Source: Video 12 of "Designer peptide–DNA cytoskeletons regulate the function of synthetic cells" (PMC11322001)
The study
The authors build an artificial cytoskeleton from self-assembling Fmoc-FF peptide filaments, joined by DNA strands attached to some of the peptides. They enclose it in cell-sized, lipid-coated water-in-oil droplets. There are no living cells.

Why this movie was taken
It is part of the heating tests, in which droplets are held at 50 °C on the microscope stage. Three droplet types are compared: FF (peptide only, no DNA crosslinker), A′ (8-base-pair crosslinker) and Am-A′m (25-base-pair poly(A)·poly(T) crosslinker). The filaments are stained with Nile red and shown in false colour, brighter meaning more signal. Images are confocal, probably maximum projections of z stacks taken about every 10 min. A title card comes first. Panels sit side by side; from the title card and the stated durations, the order is probably A′ left, Am-A′m middle, FF right, but this is not certain. The A′ and Am-A′m series last 180 min and FF 160 min, so one panel is empty at the end. Clock probably h:min. Scale bars 10 µm.

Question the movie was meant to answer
What, if anything, happens to the filaments in each type of droplet during heating, and does it depend on the crosslinker?

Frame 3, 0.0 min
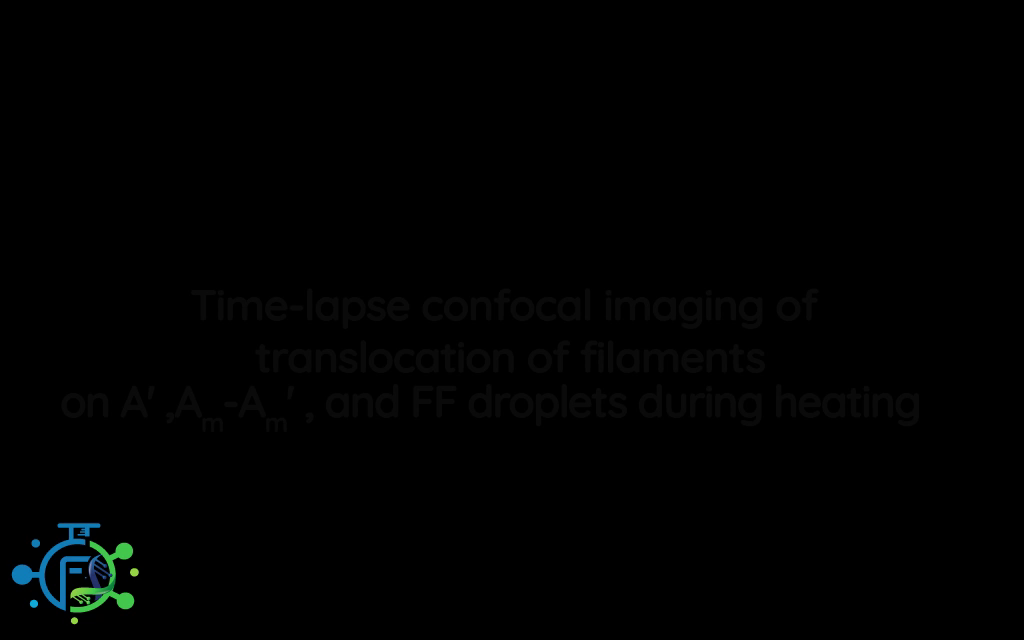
The system is a minimal, non-living cytoskeleton. Fmoc-FF peptides stack through their aromatic groups and hydrogen bonds into stiff filaments, and DNA strands carried by some of the peptides can pair to join filaments into a network. Each network sits in a cell-sized aqueous droplet whose lipid monolayer faces the surrounding oil. Nile red, which brightens in hydrophobic surroundings, reports where the filaments are, though it could also mark the lipid boundary.

Heating to 50 °C tests which bonds hold this architecture together. An 8-base-pair duplex (A′) should melt well below 50 °C in most buffers, while a 25-base-pair poly(A)·poly(T) duplex (Am-A′m) probably melts close to that temperature, depending on salt and strand concentration. FF droplets have no crosslinker, so any change there must come from the peptide, the dye or the interface. Heat could free filaments to move, bundle or settle at the lipid, or could dissolve the peptide stacks themselves.

No droplet is visible yet: this frame holds only the title card, which names "translocation of filaments" as the authors' reading. The starting arrangement of filaments, in the lumen or at the periphery, is therefore still unknown, and translocation remains to be tested against the coming frames.

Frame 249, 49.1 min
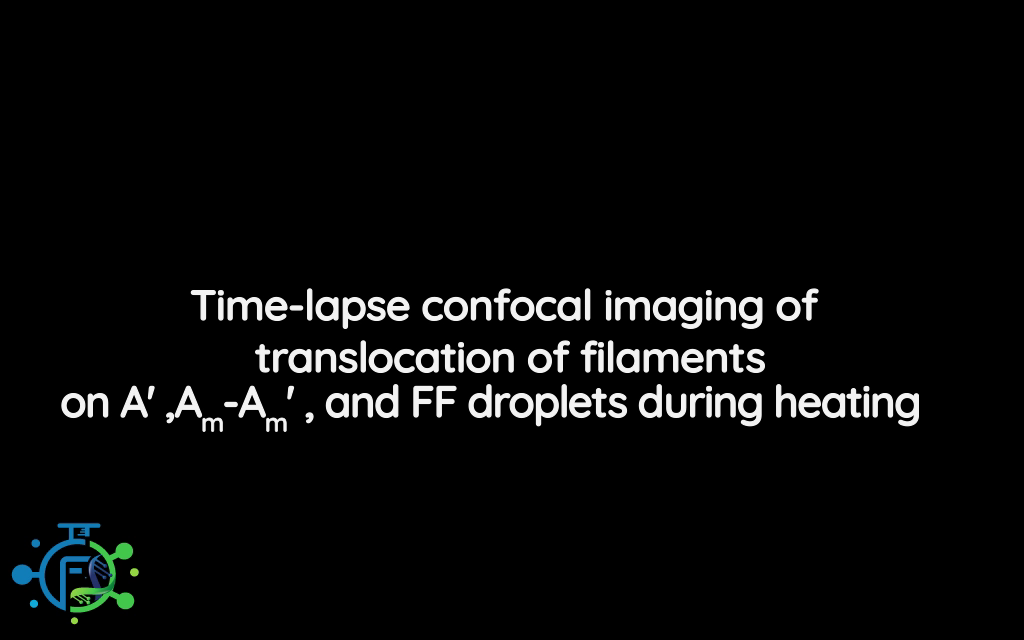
The droplets and their filaments have still not been shown: only the title card is on screen, so this interval says nothing about how the peptide networks respond to heat. The 49 min in the label comes from the frame number and counts title time, so it should not be read as 49 min at 50 °C; heating time will have to come from the clock in the panels once they appear.

The lack of any visible filament change is therefore missing data and not evidence that the networks are heat-stable. The first droplet images will matter most, because they set the baseline: whether Nile red-stained filaments begin in the lumen or already at the lipid boundary, and whether that differs between FF, A′ and Am-A′m before crosslinks could have melted.

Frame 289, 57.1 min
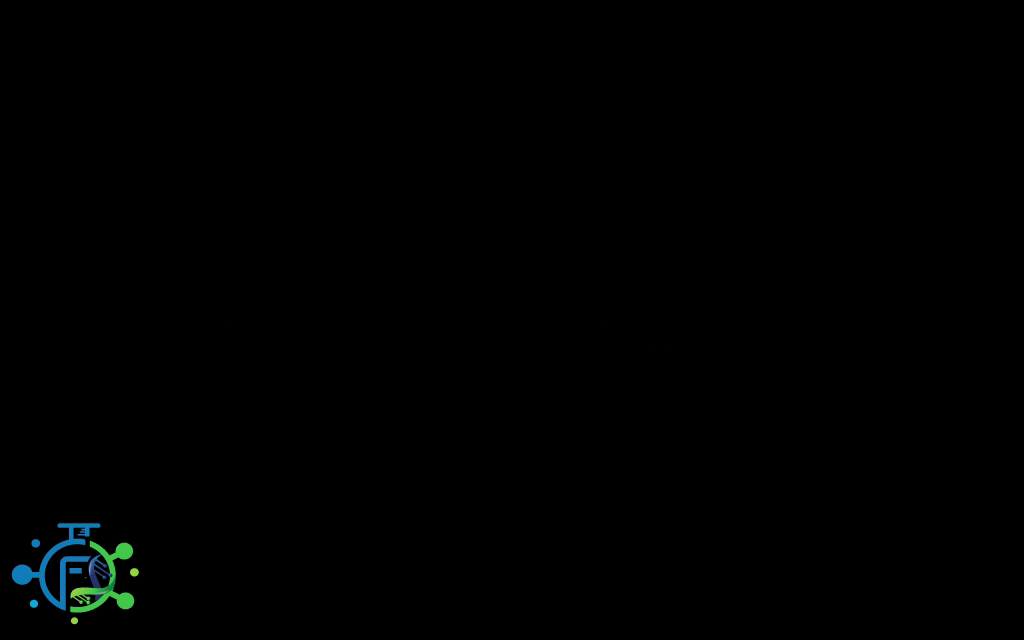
The peptide networks remain unobserved: the title card has faded to a blank screen, and no droplet of any type has yet been imaged. The darkness is an editing transition, so it cannot be read as lost Nile red signal, dissolved filaments or melted crosslinks, and the interval adds nothing for or against translocation.

The state of the filaments at the start of heating is therefore still open. When the droplets appear, the panel clock will matter for interpretation. Short DNA duplexes generally melt within seconds to minutes of reaching temperature, whereas moving long, stiff filaments through a crowded droplet is probably much slower. With images about every 10 min, the A′ crosslinks could already be open in the first heated frame, and the movie would then report mainly the slower rearrangement that follows, not the melting itself.

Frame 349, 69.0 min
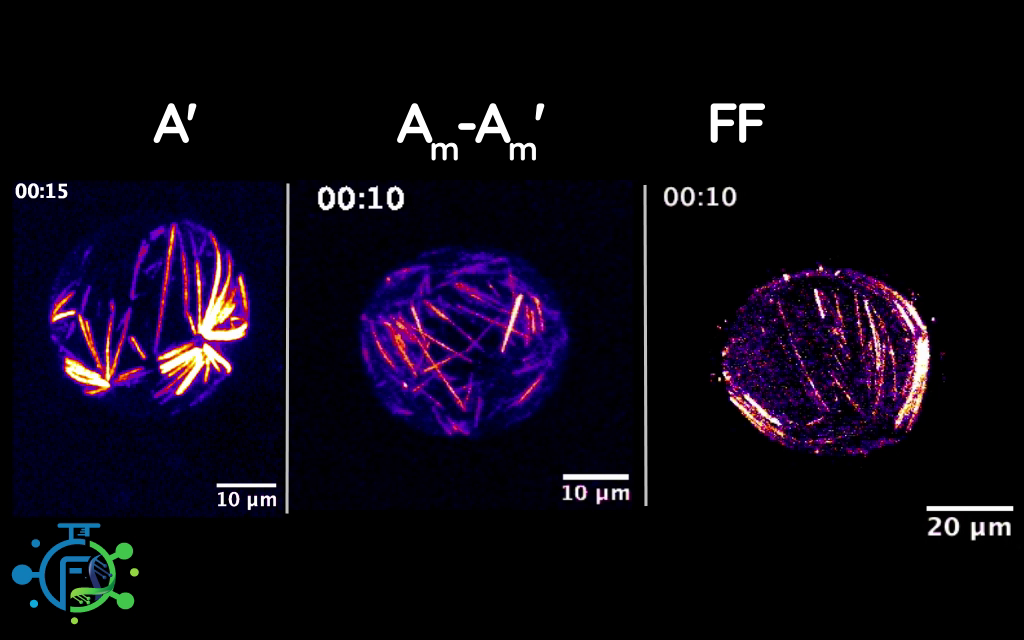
The A′ filaments meet at bright foci by 15 min on their own clock, but how much of this heating produced is unclear. In that image they radiate as aster-like fans from two foci. At time zero most curve along the boundary, yet several already converge at one bright site near an edge. In the authors' two-colour movie of this droplet, the boundary stain leaves out the droplet's cap at time zero and covers it at 15 min, and the neighbouring droplets differ, so the imaged depth changed in between. The 8-base-pair links have probably melted, which would let filaments slide and cluster by thermal motion and mutual attraction, but rotation and the new depth could explain much of the difference.

In Am-A′m, the thick rod and the outer filaments stay in place after 10 min, while a long inner filament loses part of its visible length. Most 25-base-pair links have therefore probably held, though crowding could also hold the network. The FF filaments, never crosslinked, form long arcs at both times. Their whole pattern differs between the two images, with strong Nile red signal now along two edges, and a change in depth or rotation is as likely as sliding.

The panel labels confirm the droplet order. A projection cannot separate lumen from the upper or lower surface, so inward or outward translocation is not yet shown.

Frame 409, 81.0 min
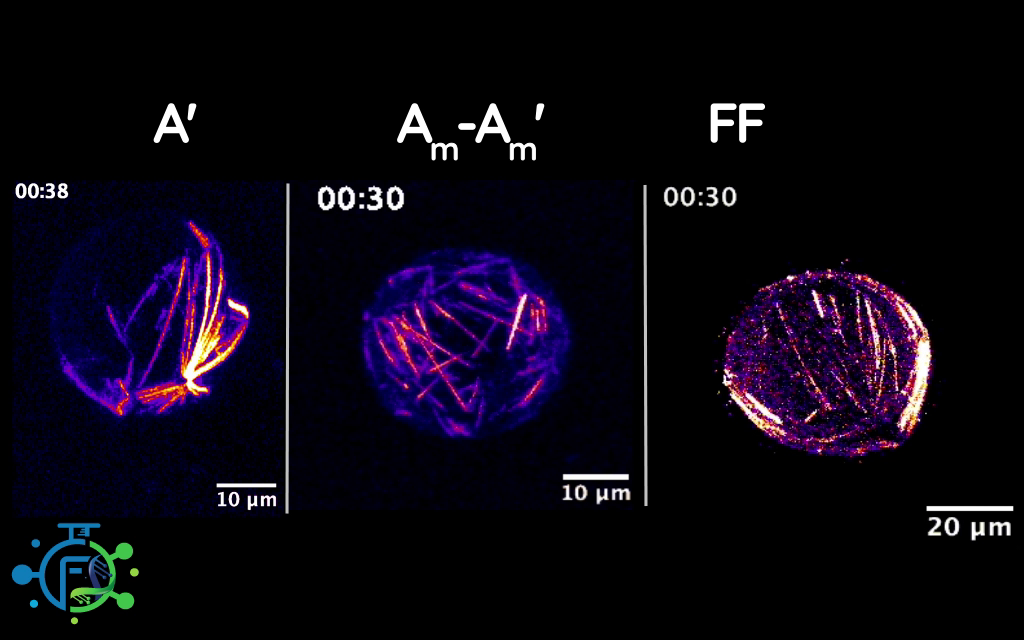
The A′ network keeps reorganising as a connected body. Between 15 and 38 min, the large aster survives and its focus moves toward the nearby droplet edge, while the smaller fan thins and dims and much of the opposite side is left nearly empty. Filaments still radiate from the same focus, so their attachment outlasts the heat that should have melted the 8-base-pair links; peptide–peptide adhesion probably holds them. Both foci shift the same way and draw closer in projection, so rotation of the whole assembly could explain much of the movement. Gathering on one side fits translocation, but filaments turned out of the imaged depth would look similar.

The Am-A′m filaments hold their crossings through 30 min, consistent with a still-linked network. The FF arcs also stay in place without any crosslinks, which weakens my earlier idea that melting alone frees filaments to move. DNA strands on the A′ filaments may alter their adhesion to each other or to the lipid, though the FF droplet is also larger.

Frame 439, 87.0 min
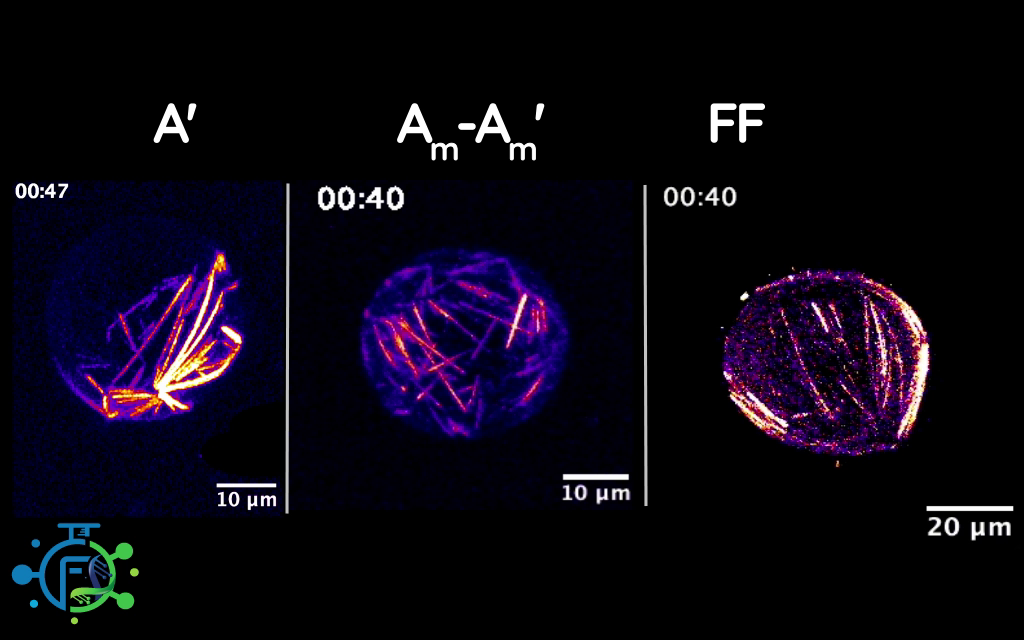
The A′ network turns mostly as one body. Over a single imaging step, from 38 to 47 min, the long filament bundles, the bright rod beside them and the line joining the two foci all swing the same way by roughly 10–20°, so the main focus stays attached to its filaments. Convection or slow droplet rotation probably carries the assembly; filaments sliding independently would have splayed the fan. The bundle ends change direction much more, and the foci still draw closer in projection, so tilt in depth or real compaction adds to the turn.

The filaments between the foci brighten again, so the fading I described earlier was probably filaments turning out of the imaged depth, not being lost. The assembly remains gathered on one side, with the opposite side nearly empty, but this step adds little evidence for further translocation.

The Am-A′m crossings and the FF arcs keep their positions through 40 min. Heat alone has therefore not visibly dissolved the peptide filaments, and lack of crosslinks alone has not made the FF filaments collapse into an aster.

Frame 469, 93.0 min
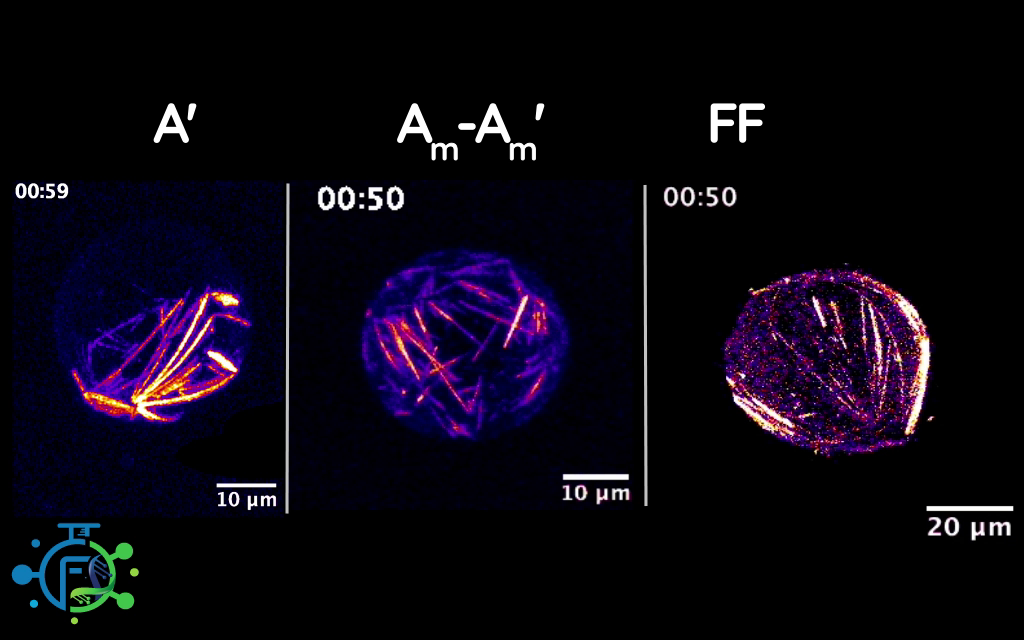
The A′ network tilts inside its droplet without gathering further. Between 47 and 59 min the line joining the foci turns by about 12° and the long bundles by about 7° the same way. The bright rod lengthens in projection but keeps its angle, and the far ends of the long bundles now hook sharply to one side. In-plane turning cannot do this; a roll in depth of one connected body could, and bending against the lipid may add to it. The filaments stay as far off-centre as before, about 0.4 of the droplet radius, and the foci do not draw closer, so the one-sided arrangement is held but does not visibly advance.

Most Am-A′m crossings persist through 50 min, with slight dimming of some filaments and a tilt of a few degrees in the thick rod, consistent with a network that is still linked but not frozen. In FF, some inner filaments shift and now lean toward a shared region near the boundary, without a bright focus. Uncrosslinked filaments are therefore less static than I described, although slow droplet rotation could contribute.

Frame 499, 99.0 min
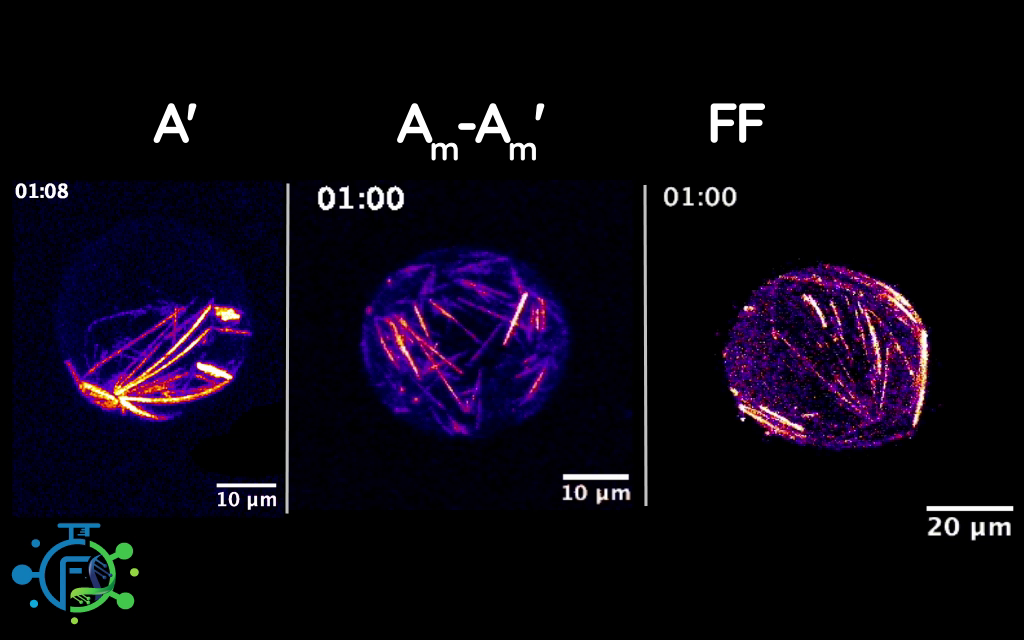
The A′ assembly rolls in depth as a connected body. From 59 to 68 min its long bundles swing about 14° one way, while the bright rod and the hooked bundle ends turn roughly 10–17° the other way. Rotation within the image plane cannot do this, so my earlier emphasis on in-plane turning fits this step poorly. A largely rigid assembly that tilts toward or away from the viewer can, without any change in its shape, though slight flexing at loosened junctions is not excluded. The bundles keep their projected length and the main focus moves closer to the smaller one, as tilt would also produce. The filaments still meet at the main focus, so attachment there persists, and the assembly sits only slightly farther off-centre than before. One-sided gathering is maintained more than advanced.

Most Am-A′m crossings hold through 60 min. In FF, the inner filaments keep their lean without gathering into a bright focus, and the edge bundles dim, especially on one side. Shift in depth or bleaching is possible, so this does not show dissolution.

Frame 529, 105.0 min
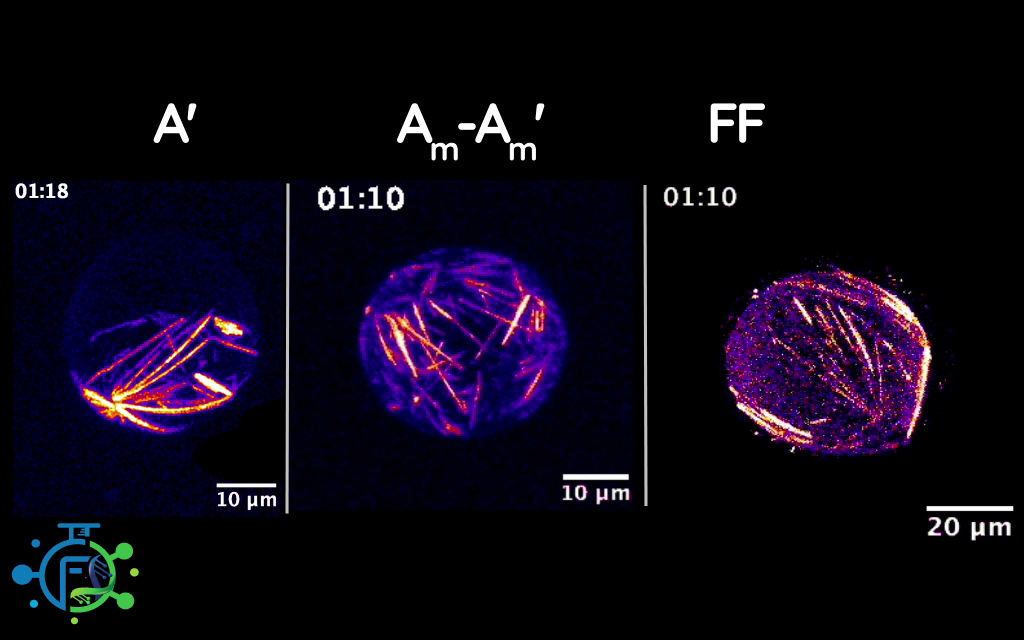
The A′ assembly rocks back while staying joined at its main focus. From 68 to 78 min, the bright rod and the hooked bundle ends turn roughly 8–14° opposite to their previous step, whereas the long bundles barely turn. A reversal in some parts and not in others suggests a connected assembly that slowly tilts in depth, carried by fluctuating flow or droplet rotation, with perhaps some flexing at its junctions; it does not look like a steady pull. The filaments remain gathered on one side and the opposite side stays nearly empty, so the one-sided state persists, probably through peptide–peptide adhesion.

Most Am-A′m crossings hold through 70 min. The whole panel brightens, background included, so display scaling or gain changed and the brighter filaments say nothing about filament amount. In FF, the edge bundles also brighten again, which argues against dissolution there, although speckle rises even outside the droplet, so altered gain or contrast may contribute. The inner FF filaments keep their lean without forming a bright focus.

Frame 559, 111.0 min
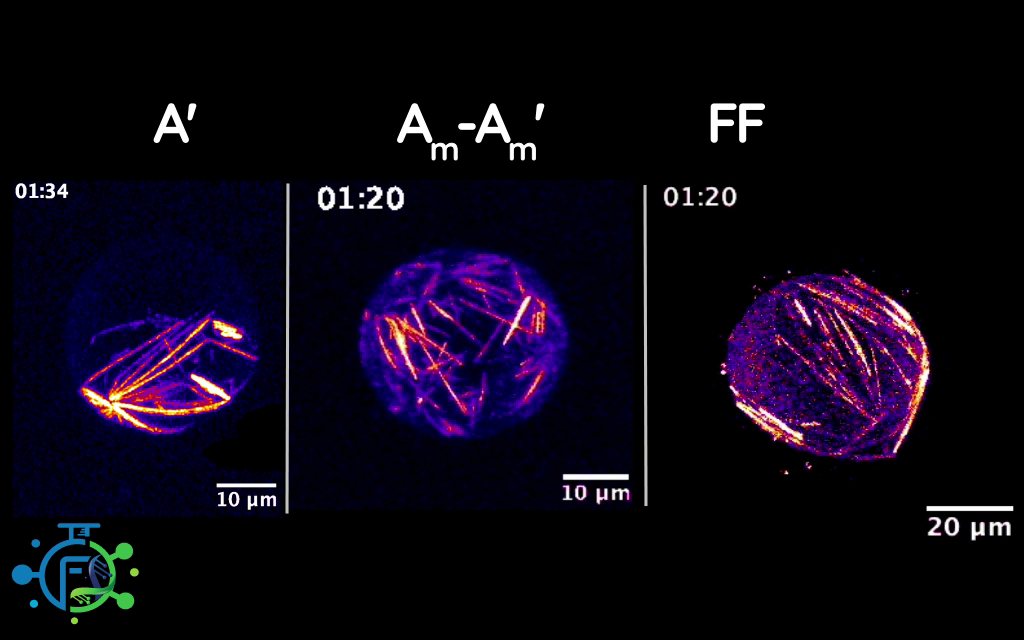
The A′ assembly has largely settled. Over a longer step, from 78 to 94 min, the bright rod turns only several degrees in the same direction as in the last step and the long bundles lean only slightly, while the main focus stays put and the opposite side stays nearly empty. The filaments are probably held by adhesion to each other and by the confining lipid boundary, so one-sided gathering is no longer progressing visibly.

The uncrosslinked FF filaments change more. One edge bundle turns by roughly 10° and extends farther along the boundary, where the droplet outline becomes a sharper corner. The tip of a second edge bundle now stands just off the outline, by about 2 µm. Stiff filaments pressing on the soft lipid–oil interface could produce both, although a different imaged depth could contribute. More filaments are resolved beside that edge, but speckle falls too, so clearer imaging may have revealed them; new assembly is not shown. Inner filaments still lean toward this side without a bright focus.

Most Am-A′m crossings hold through 80 min, still consistent with remaining DNA links.

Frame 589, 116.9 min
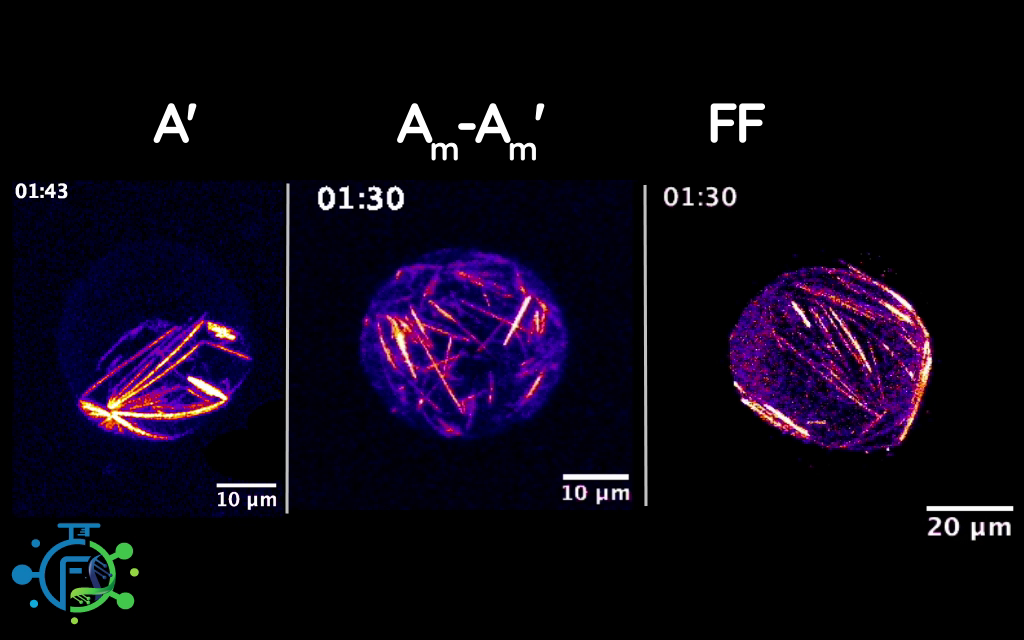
An FF filament bundle now reaches past the droplet outline. Its tip, which stood barely clear at 80 min, projects by about 3 µm at 90 min while its base still runs along the boundary. A stiff bundle whose end no longer follows the curved interface would do this, and the droplet surface may be giving way to it; a bundle lying against the outside is not excluded. The corner made by the other edge bundle persists into a second image, which makes filaments pressing on the soft interface more likely than a chance change of imaged depth. The inner filaments keep their lean.

The A′ assembly stays joined and one-sided with only small adjustments. From 94 to 103 min the long bundles, the bright rod and the hooked ends all turn the same way by about 3°. A faint outlying filament that extended toward the empty side now curves down closer to the long bundles. Adhesion, bending against the lipid or a turn in depth could explain this.

The Am-A′m outer clusters and thick rod hold through 90 min, but a long inner filament now crosses the middle at a new angle, so filaments farther from the boundary have some freedom to move.

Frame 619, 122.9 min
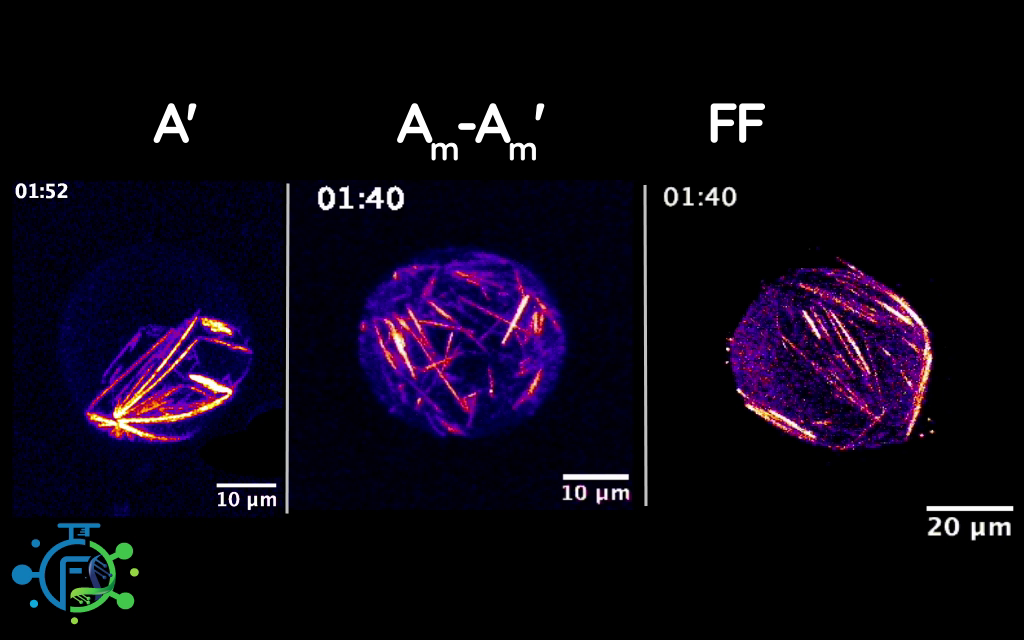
The A′ assembly now rotates within its droplet almost as a rigid body. From 103 to 112 min, the long bundles, the curved lower bundle, the bright rod, the hooked bundle ends and the line joining the foci all turn the same way by roughly 4–9°, while the long bundles keep their projected length. The foci sweep along the nearby boundary by about 2 µm and the rod's outer end swings oppositely, as expected for a turn about the droplet's centre. Slow flow or convection probably drives this, with adhesion holding the filaments together. My earlier statement that the assembly had largely settled applies better to its internal arrangement than to its orientation. The opposite side stays nearly empty, so gathering persists without visibly advancing.

The Am-A′m outer clusters hold through 100 min, and the inner filament that had turned keeps its new course. In FF, the bundle tip beyond the outline has lengthened to about 5 µm, so the protrusion is growing and is not a chance of focus. The inner filaments still lean toward the persistent corner without forming an aster.

